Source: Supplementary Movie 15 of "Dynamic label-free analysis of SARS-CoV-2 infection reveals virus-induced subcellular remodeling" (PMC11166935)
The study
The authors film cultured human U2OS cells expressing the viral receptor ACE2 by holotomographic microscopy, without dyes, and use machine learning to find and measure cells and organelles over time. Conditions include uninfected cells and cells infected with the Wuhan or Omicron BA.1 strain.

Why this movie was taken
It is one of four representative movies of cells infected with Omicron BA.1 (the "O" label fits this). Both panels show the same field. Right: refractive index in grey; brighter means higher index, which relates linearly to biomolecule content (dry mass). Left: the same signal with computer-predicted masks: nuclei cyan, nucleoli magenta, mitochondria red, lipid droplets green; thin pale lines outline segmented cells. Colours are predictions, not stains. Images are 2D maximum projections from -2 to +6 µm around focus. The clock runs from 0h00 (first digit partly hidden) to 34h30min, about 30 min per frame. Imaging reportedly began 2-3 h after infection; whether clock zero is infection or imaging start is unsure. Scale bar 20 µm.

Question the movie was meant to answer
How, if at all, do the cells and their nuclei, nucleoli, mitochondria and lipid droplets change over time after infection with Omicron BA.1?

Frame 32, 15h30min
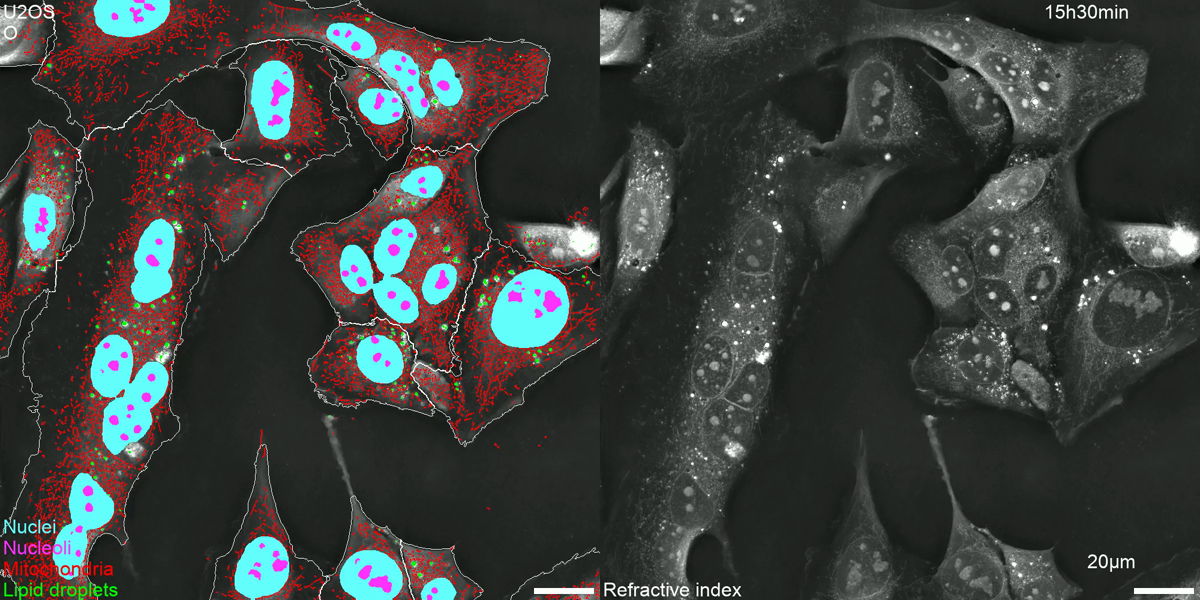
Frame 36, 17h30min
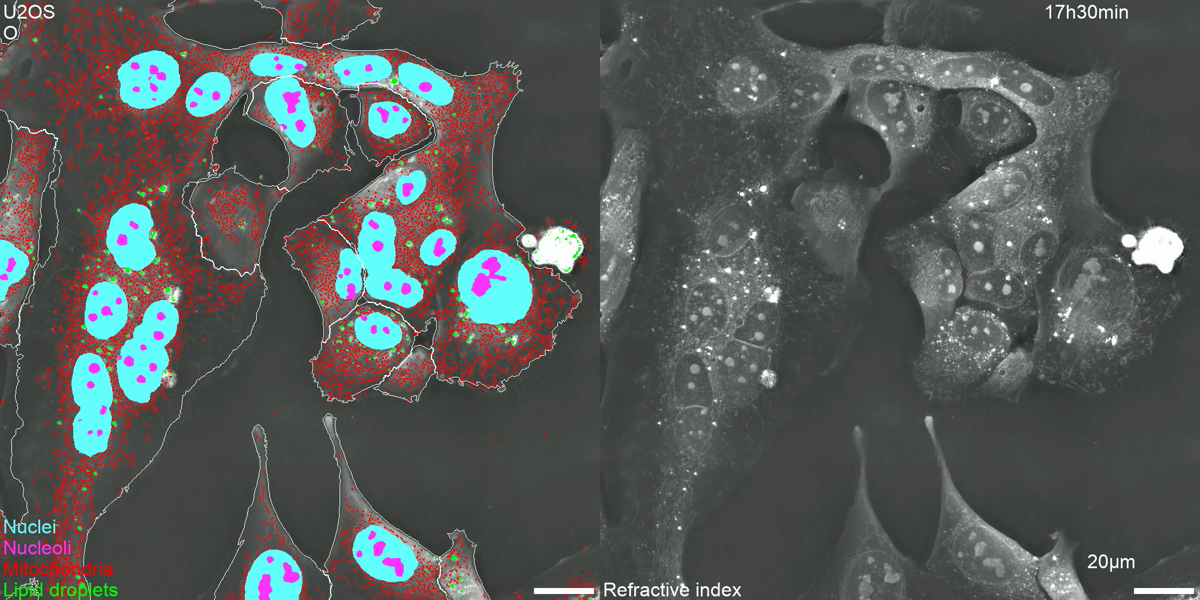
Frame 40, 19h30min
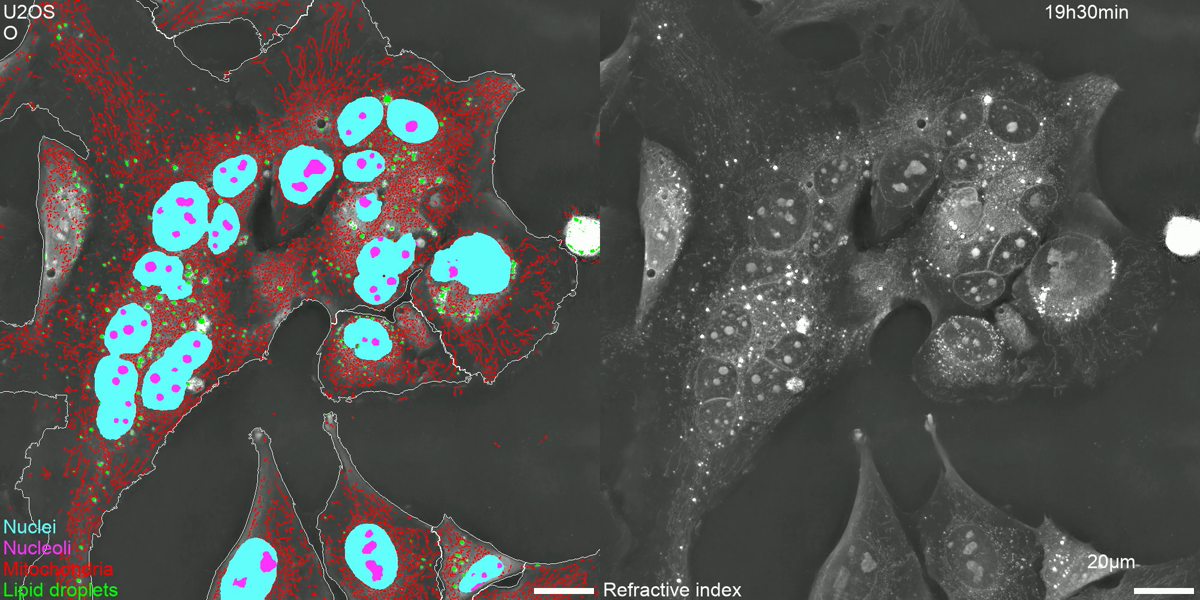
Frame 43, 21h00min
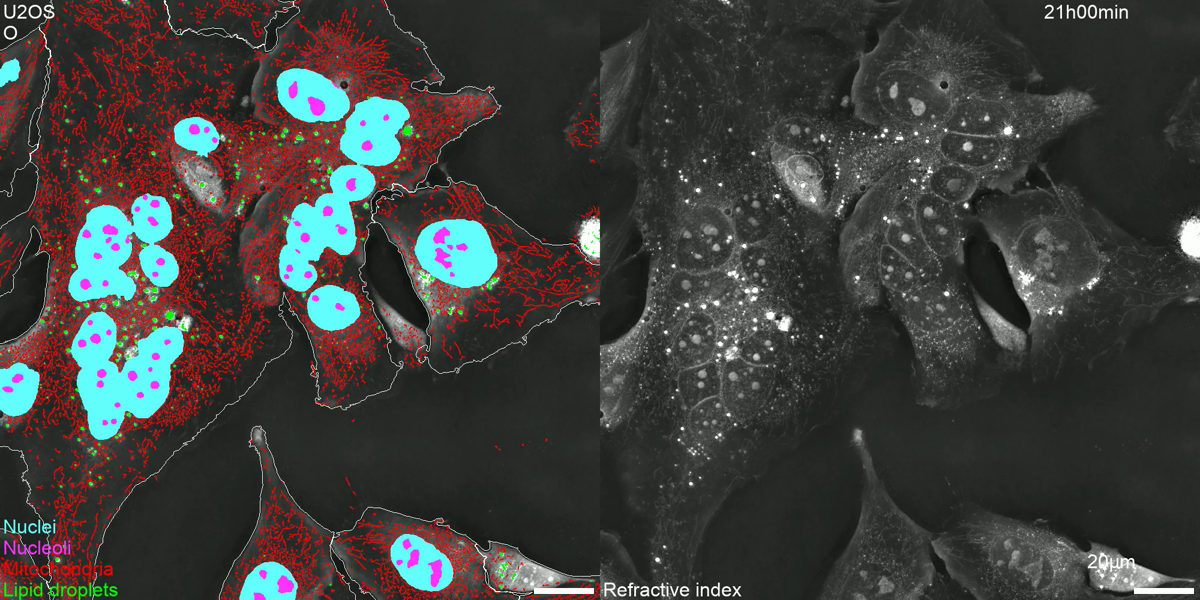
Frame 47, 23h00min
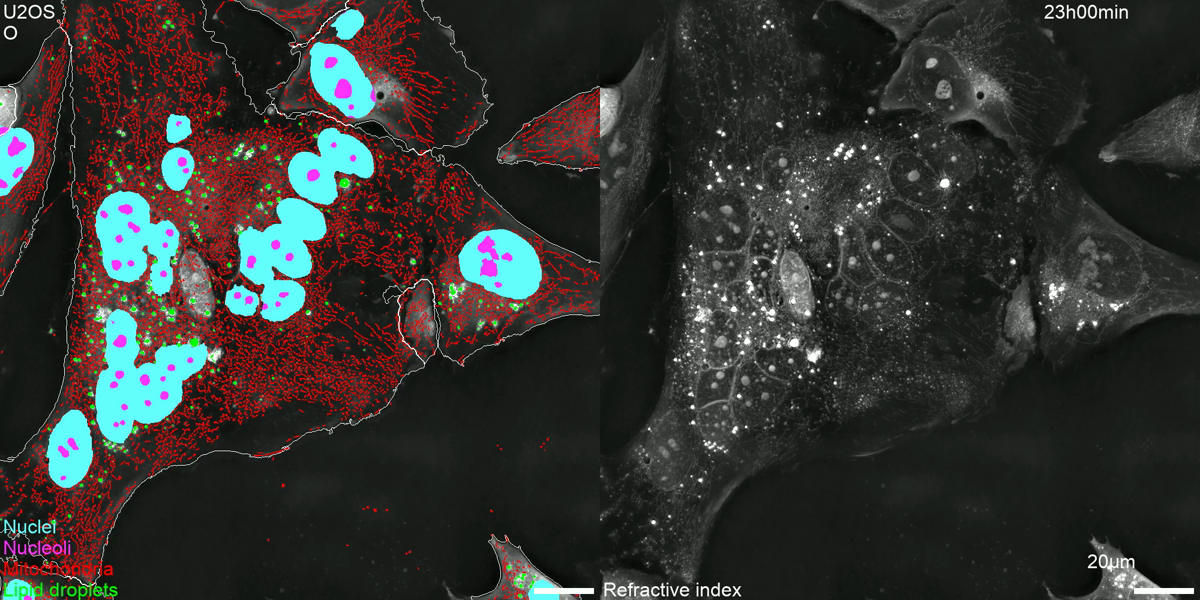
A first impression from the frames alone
A fusion-resistant cell may be enclosed and condensed inside the syncytium. Seen: a sharp-edged dense cell lies against the cluster for hours, compacts at 20h30, is a spindle between the groups at 21h00-23h30, is replaced by a ringed body by about 24h00, and ends as a smooth, very dense sphere. Inference: it is probably one cell, trapped as the groups closed around it, then killed or digested as in entosis. Cell-in-cell death inside a viral syncytium would be a different fate from fusion. Its identity across the 20h30-21h00 step and its true enclosure are unproven in a maximum projection.

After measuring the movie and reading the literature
Dense cell condenses within a SARS-CoV-2 syncytium
In one Omicron-infected culture, one dense cell caught between merging giant cells did not visibly blend in as three dense cells in other movies did; it became a ringed body among the giant cell's nuclei and then a very dense ball, but whether it was truly inside cannot be told from a flattened image.

What cannot be tested comes first. Enclosure needs the z-stack, and cause of death needs vacuole and caspase markers; the movie offers only a maximum projection. The claim rests on one cell in one movie, and none of the five other movies sampled shows it.

When SARS-CoV-2-infected U2OS cells touch a syncytium they usually merge with it. Three dense cells followed in Movies 13, 12 and 14 appear to have fused, the first two with a sharp loss of density: 184 to 51, and 69 to 34 grey levels. In the main movie a dense, nucleated spindle lies between two merging groups from 21h00 to 23h30. At 24h00 a ringed body 11-12 µm wide takes its place, no less dense, with a dark crescent, a curved outline and a flattened neighbouring nucleus. From 26h30 to 28h00 its brightness rises from 125 to 224, and it stays a 12-13.6 µm dense sphere to the end, moving with the surrounding syncytium. That is what is seen. Death is inferred from the condensed look.

The first reader's longer history is weaker. The link from the cell on the right cluster to the spindle crosses a 35 µm jump between frames 42 and 43 where neighbour tracking fails.

Three findings count against enclosure followed by killing. First, projected content falls by 27-41% between 23h30 and 24h00. Rounding could explain that, but so could fusion that left only the nucleus, which then condensed. Second, the Movie 12 cell sat in a similar dark-rimmed pocket for about 2.5 hours and then fused, so this outline does not prove lasting enclosure. Third, another unfused cell at the free edge of the same syncytium also condensed, with no visible enclosure. For enclosure, the open slit at 22h30 reads as background while the later gap does not, but the gap is only slightly brighter than neighbouring nucleoplasm.

I put enclosure then condensation at about 40%, death on top or in an open pocket at about 30%, and nuclear condensation after fusion at about 25%. Digestion, and so entosis proper, is not supported: the body neither shrinks nor fades.

The paper does not report it. Figures 1, 3, 4, 5 and 7 and three supplementary pages were viewed; a legend only notes single cells that did not fuse. The nearest opened paper describes spike syncytia internalising and killing lymphocytes. What would be new is a same-line inner cell, seen once. The authors' z-stacks at 23h30-26h30 would decide enclosure.

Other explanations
1. It fused at f48-49 and its nucleus alone condensed in shared cytoplasm (~25%, raised). FOR: ring (11-12 µm) is close to the spindle's nucleus in size; lower cell border lost at f49; projected content falls 27-41%; after apparent fusion in Movie 14 a bright patch persists locally for hours, so fusion need not equalise everything at once. AGAINST: nuclei of the other fused cells look normal; other core nuclei do not condense this way.

2. The cell lies on top of the syncytium or in an open pocket, and dies there (~30%). FOR: maximum projection; the Movie 12 pocket cell; a bright body in Movie 12 looks inside a cell for hours and is later at its edge; the unenclosed edge cell condensed too. AGAINST: covered gap, flattened nucleus, no detachment in about 10 h; but an adherent body would also co-move.

3. The 'gap' is a host nucleus seen in projection (~30%; removes evidence for enclosure, does not explain the sphere). FOR: syncytial nuclei are dark ovals with thin outlines of similar size; in 2 of 12 nucleoplasm samples values (50, 52) reach the gap range. AGAINST: gap minimum 39-56 against mostly 22-38.

4. Aggregated droplets or debris (<5%): a nucleated cell precedes it. Display artefact (<3%).

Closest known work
Nearest opened: PMC8684830, a commentary reporting Zhang et al. 2021 (primary paper not found by search, not opened). Spike syncytia internalise lymphocytes as heterotypic cell-in-cell structures, and the lymphocytes die in time-lapse. SAME: a cell in a spike syncytium that dies. DIFFERENT: here a U2OS-ACE2 neighbour from the same culture, live Omicron BA.1, label-free. Left as new: only the possible same-line inner cell, n = 1, enclosure unproven.
PMC8534218 (opened): cell-in-cell classification; entosis gives an intact inner cell in a large vacuole with a crescent host nucleus, then digestion or escape. It lists the COVID lymphocyte case as unclassified. SAME: outline geometry. DIFFERENT: no digestion and no proven vacuole here.
PMC5624876 (abstract only): entosis stages in adherent A431 and MCF7 cells, no virus.
PMC8384103 (listing only): pyroptosis of spike syncytia; the syncytium itself dies.

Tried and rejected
Splice or repeat in the main movie: none evident. Debris origin: rejected by the nucleated spindle. Whole-cell fusion with equalised density: disfavoured using fusion controls. Tracking f42-43 by neighbour displacement: failed. Dark gap as proof of a vacuole: rejected, small margin over nucleoplasm and the same look before fusion in Movie 12. In a check the small f50 and f52 discs read 100 and 96 and caught bright structure, so only minima are used. Co-movement as proof of enclosure: rejected. The Movie 12 fusion control is hand-placed; its disc falls gradually 103 to 69 over f100-114, then to 34 at f116 and 47 at f118, and f115-117 look like repeated frames, so its timing is no better than 30 min.

